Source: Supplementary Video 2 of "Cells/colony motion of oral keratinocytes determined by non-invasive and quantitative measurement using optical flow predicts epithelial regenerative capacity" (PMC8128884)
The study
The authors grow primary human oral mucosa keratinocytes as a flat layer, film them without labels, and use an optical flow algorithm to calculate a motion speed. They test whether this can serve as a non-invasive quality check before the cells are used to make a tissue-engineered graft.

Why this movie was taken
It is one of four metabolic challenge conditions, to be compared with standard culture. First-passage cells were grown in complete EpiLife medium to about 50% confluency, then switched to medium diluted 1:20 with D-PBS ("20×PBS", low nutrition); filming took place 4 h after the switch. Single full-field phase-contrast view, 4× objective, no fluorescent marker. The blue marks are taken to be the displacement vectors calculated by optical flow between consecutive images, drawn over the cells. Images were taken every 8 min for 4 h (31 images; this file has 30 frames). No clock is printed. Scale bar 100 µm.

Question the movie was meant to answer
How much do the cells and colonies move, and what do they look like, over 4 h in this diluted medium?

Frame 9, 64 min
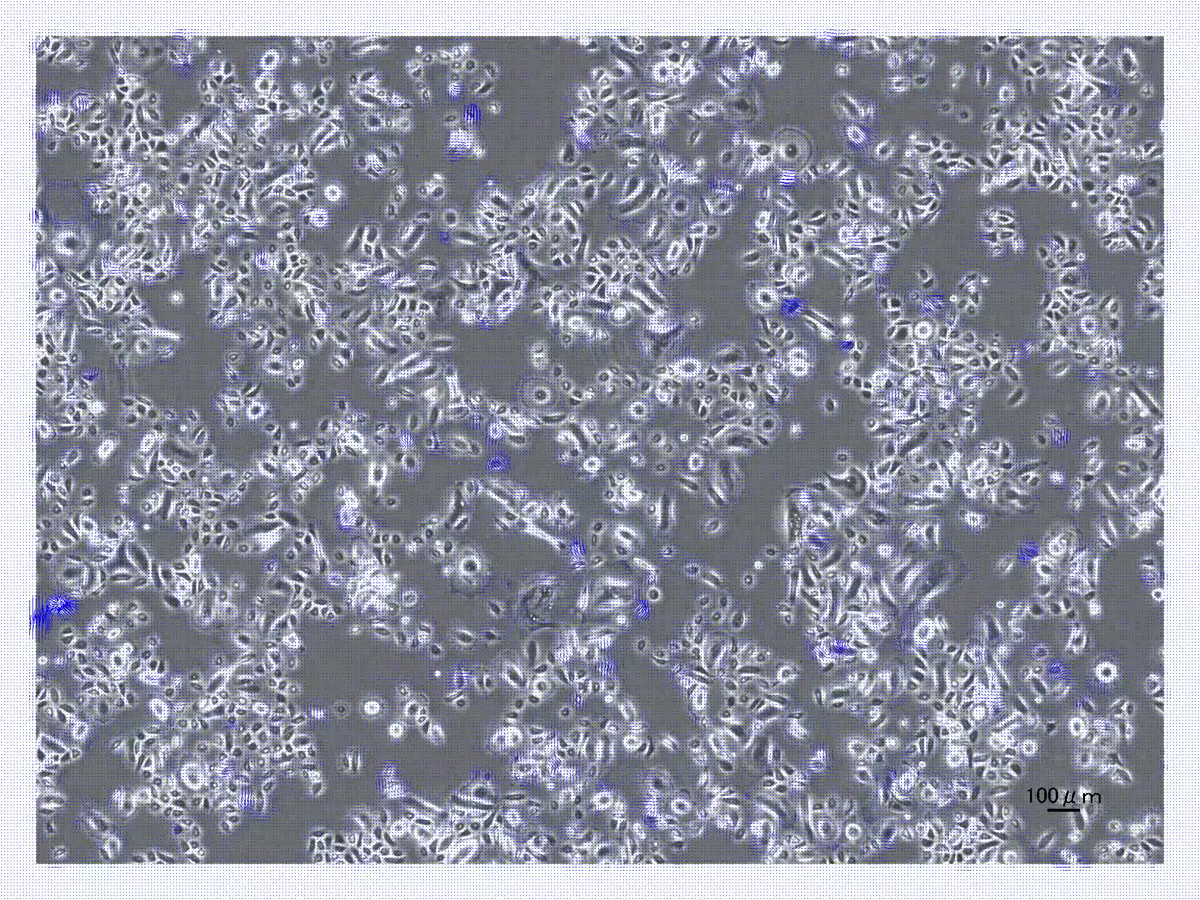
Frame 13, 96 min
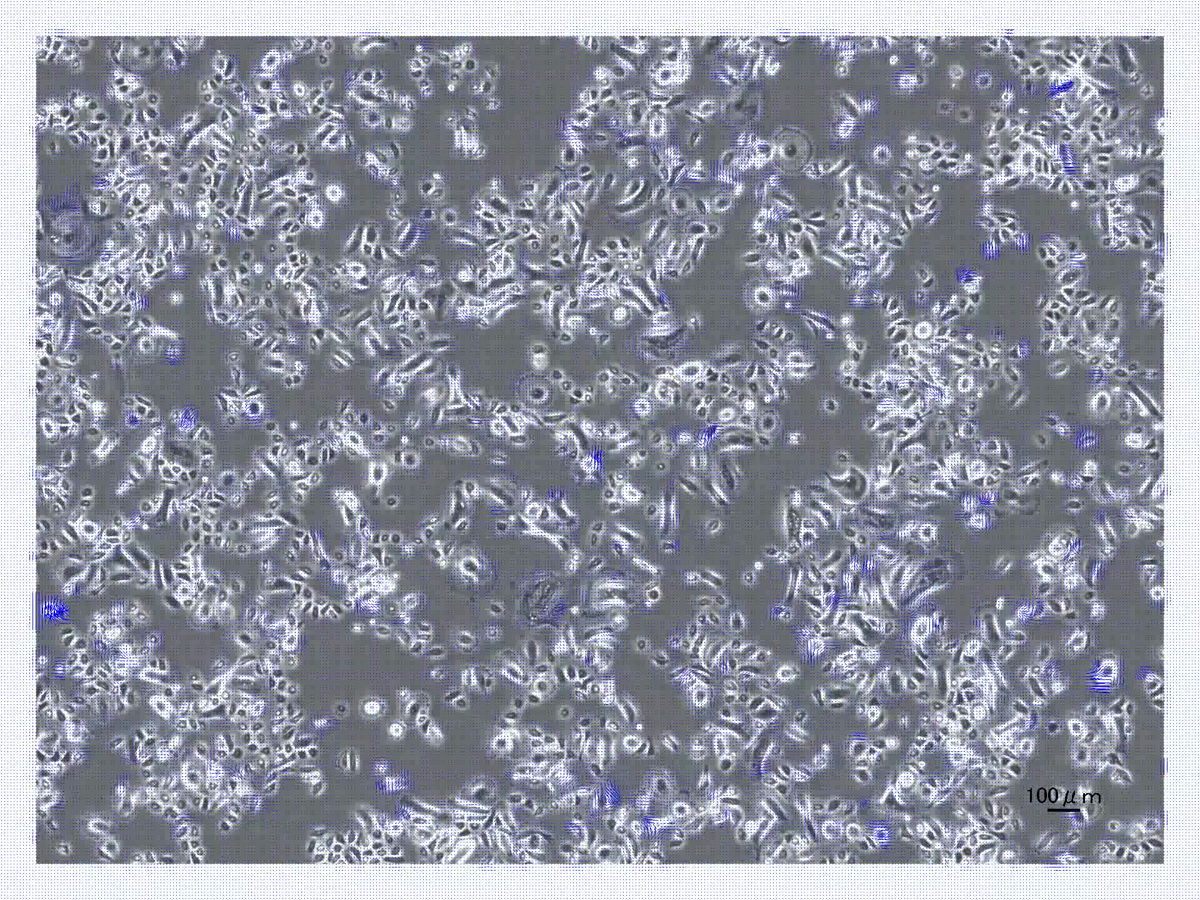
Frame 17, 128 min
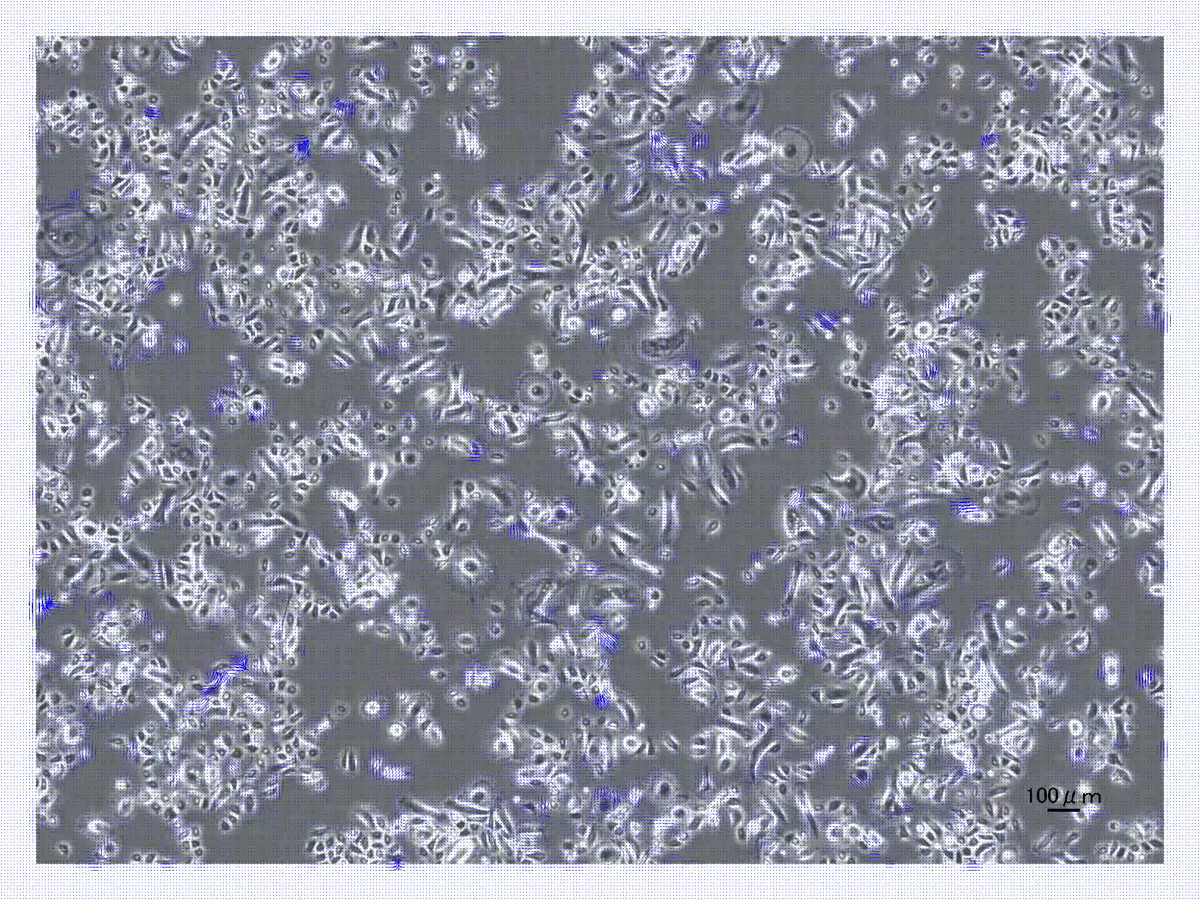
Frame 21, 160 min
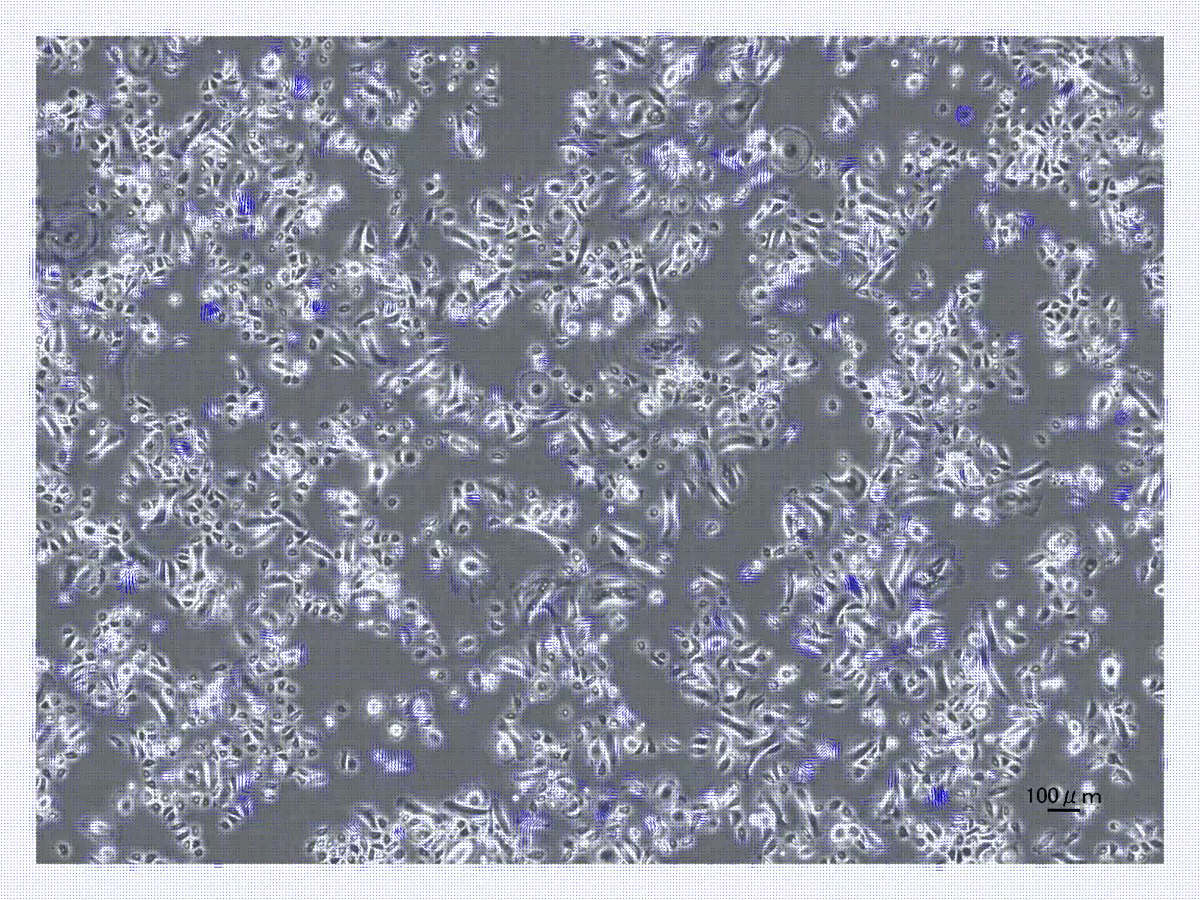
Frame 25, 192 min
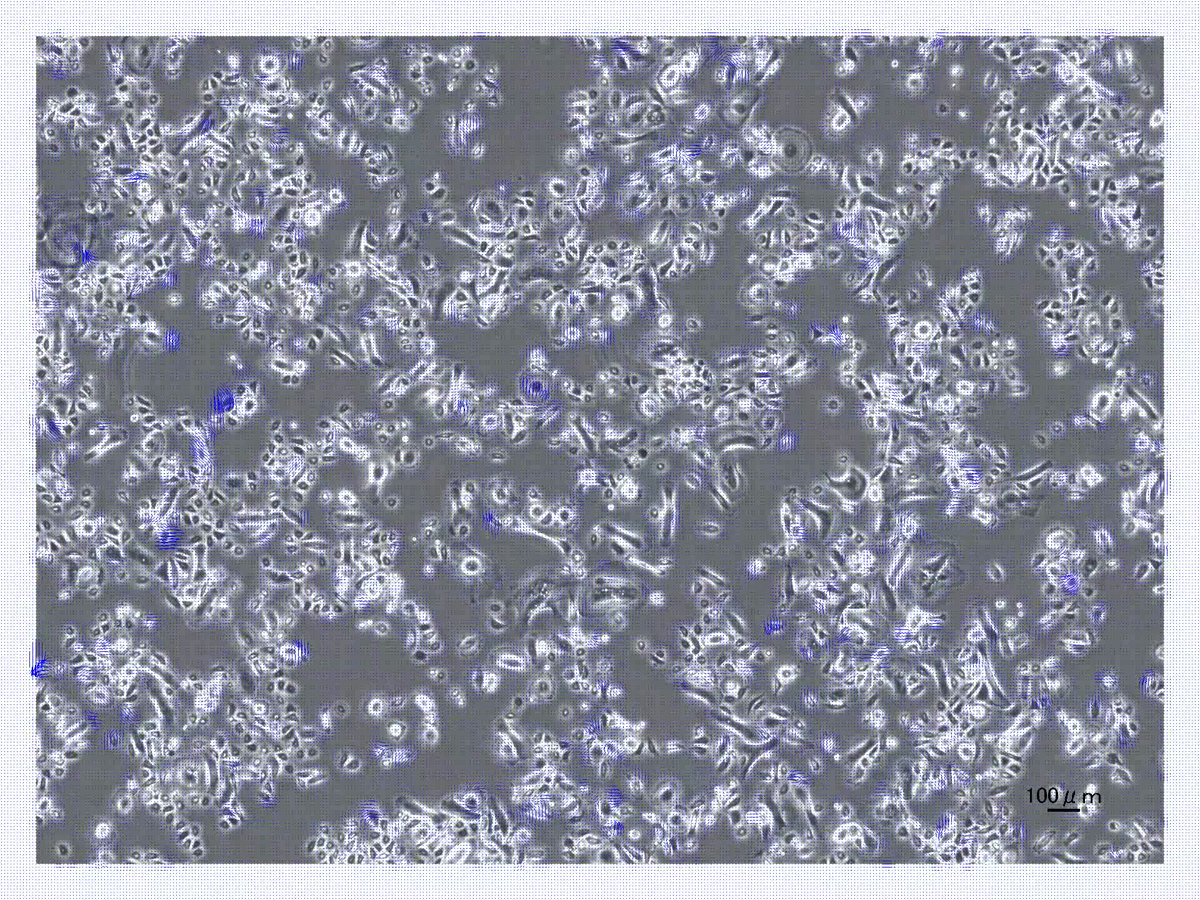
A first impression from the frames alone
One keratinocyte crawls persistently for almost 3 h while neighbours beside the same open substrate stay put. Seen: the cell moves broadside, with vectors in most images, about 155 µm between 64 and 232 min (about 55 µm/h by the earlier measurements). A small companion lobe flares at 208 min and is left as a bright dot by 216 min. The paired round cells it approaches hardly move. Known: human keratinocytes elsewhere migrate persistently with a broad leading edge. Inference: the diluted medium does not remove polarity from every cell, so low mean motion may mean fewer polarised cells rather than slower crawling in all of them.

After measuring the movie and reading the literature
A rare steady crawler in nutrient-poor medium
In one field of strongly diluted medium, one mouth-lining cell, at first joined to a smaller body that it later left behind, crawled straight across a bare gap at about 58 µm/h while six bodies around the gap moved far less, but about half of the isolated cells in a normal-medium movie crawl at least this straight and far.

What could not be tested comes first: cause, donor effects, polarity markers and whether fast cells form a separate class. There is one field per condition, and the raw Video 5 could not be measured.

A bright cell does leave the lower colony and cross the bare gap. With the overlay filtered out, its main body moves 133 µm in 136 min, about 58 µm/h, with straightness 0.94. The field does not drift, and 6 of 6 other tracked bodies around the gap have best displacements of only 14-56 µm over an equal window. It travels broadside. I infer active, directed crawling, not transport by flow.

One detail needs correcting. In frame 1 a small separate body already sits just ahead of the colony cell. The two advance together until frames 26-27; the smaller then steps back and two bright dots remain, while the larger goes on to the round cells. Whether it was a failing second cell or a shed fragment cannot be settled at 4x.

Long tracks were then compared in five conditions. Tracks moving at least 100 µm in 136 min with straightness ≥0.8 number, among isolated bodies, 2 of 106 in 20xPBS, 5 of 87 in 5xPBS, 29 of 98 after four days unfed, 0 of 92 after seven days and 52 of 101 in standard medium. So the detector works where crawling is common, and this cell is an extreme in its own movie: second of 649 tracks. Only it is clean by eye among the eight that pass.

So at least one cell keeps directed crawling in diluted medium. The reader's alternative, fewer polarised cells rather than slower ones, does not hold here: median isolated speed is 14 against 77 µm/h, and straight tracks run at 25 against 84 µm/h. The target is slower than the median isolated standard cell. Straight isolated tracks are 18% against 56%, but almost immobile seven-day unfed cells give 21%, so this share does not measure polarity cleanly. Speeds in 20xPBS look continuous (10th, 50th, 90th percentiles 4, 14, 30 µm/h), and four-day unfed cells show a plainer fast minority; both speak against a special class in 20xPBS.

The paper plots the lower mean speed (Fig. 3) and notes mixed moving and non-moving cells, without single-cell persistence in what I read. The same group showed that removing EGF lowers motion, and persistent broad-front crawling is established in human keratinocytes. This is a known behaviour, seen rarely in poor medium. Tracking raw images from several donors with a nuclear label would be the next step.

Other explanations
1. Loose cell pushed by flow (about 3%). For: bright body. Against: 17 intervals of steady heading, while 6 of 6 bodies near the gap moved 7-50 µm overall.
2. Several cells in succession (about 5% for the main body). Positions step smoothly 2-3 px per frame; but the elongated outline at frames 8-12 is main body plus companion.
3. Companion is a second cell that stalled, shrank or died (about 55%). For: separate dark body with halo in frame 1, bright dots at the end. Against: no nuclear label, 4x phase.
4. Companion is a shed lobe or tail fragment (about 40%). For: it steps back about 9 px on separation and leaves two dots. Not decidable here.
5. Tracking or vector artefact (about 2%). The body is visible with the overlay removed.
6. Attraction to the round cells (about 5%). One event, no test of direction.

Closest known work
Nearest, PMC10392064 (opened at passages): same group; removing EGF from complete EpiLife significantly lowers mean motion speed of oral keratinocytes. Same cells and readout; different in that it is a mean, without single-cell persistence in the passages read. 
PMC8128884 (opened): source; same movie, averages only.
PMC10881163 (opened at passages): human epidermal keratinocytes migrate persistently with one broad protrusion; same behaviour, there with EGF stimulation.
PMC6904747 (opened at passages): optical flow of human keratinocyte colonies; collective motion, not isolated cells in diluted medium.
PMC8359832: tried, not in the open collection; may hold single-cell distributions.
Migrasome reviews such as PMC11473597: search result only; weak resemblance to the dots.
Left as new: only the single-field description of a rare directed crawler and the single-track speed comparison.

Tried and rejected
Low-threshold mask merged the main body, companion and round cells; replaced by a +75 grey-level threshold. Scripts in checks stopped early; Video 5 never completed. Link radius 13 instead of 9 px raised the 20xPBS share from 1.2% to 2.0% of all tracks and left isolated at 1.9%; the order of conditions was kept. The 8 passing tracks were checked by eye: the target is clean, several others lie in crowded areas and may be identity swaps, including possibly the one that ranks above it. No test for two classes was run. Flow, drift and overlay artefact rejected as main explanations.

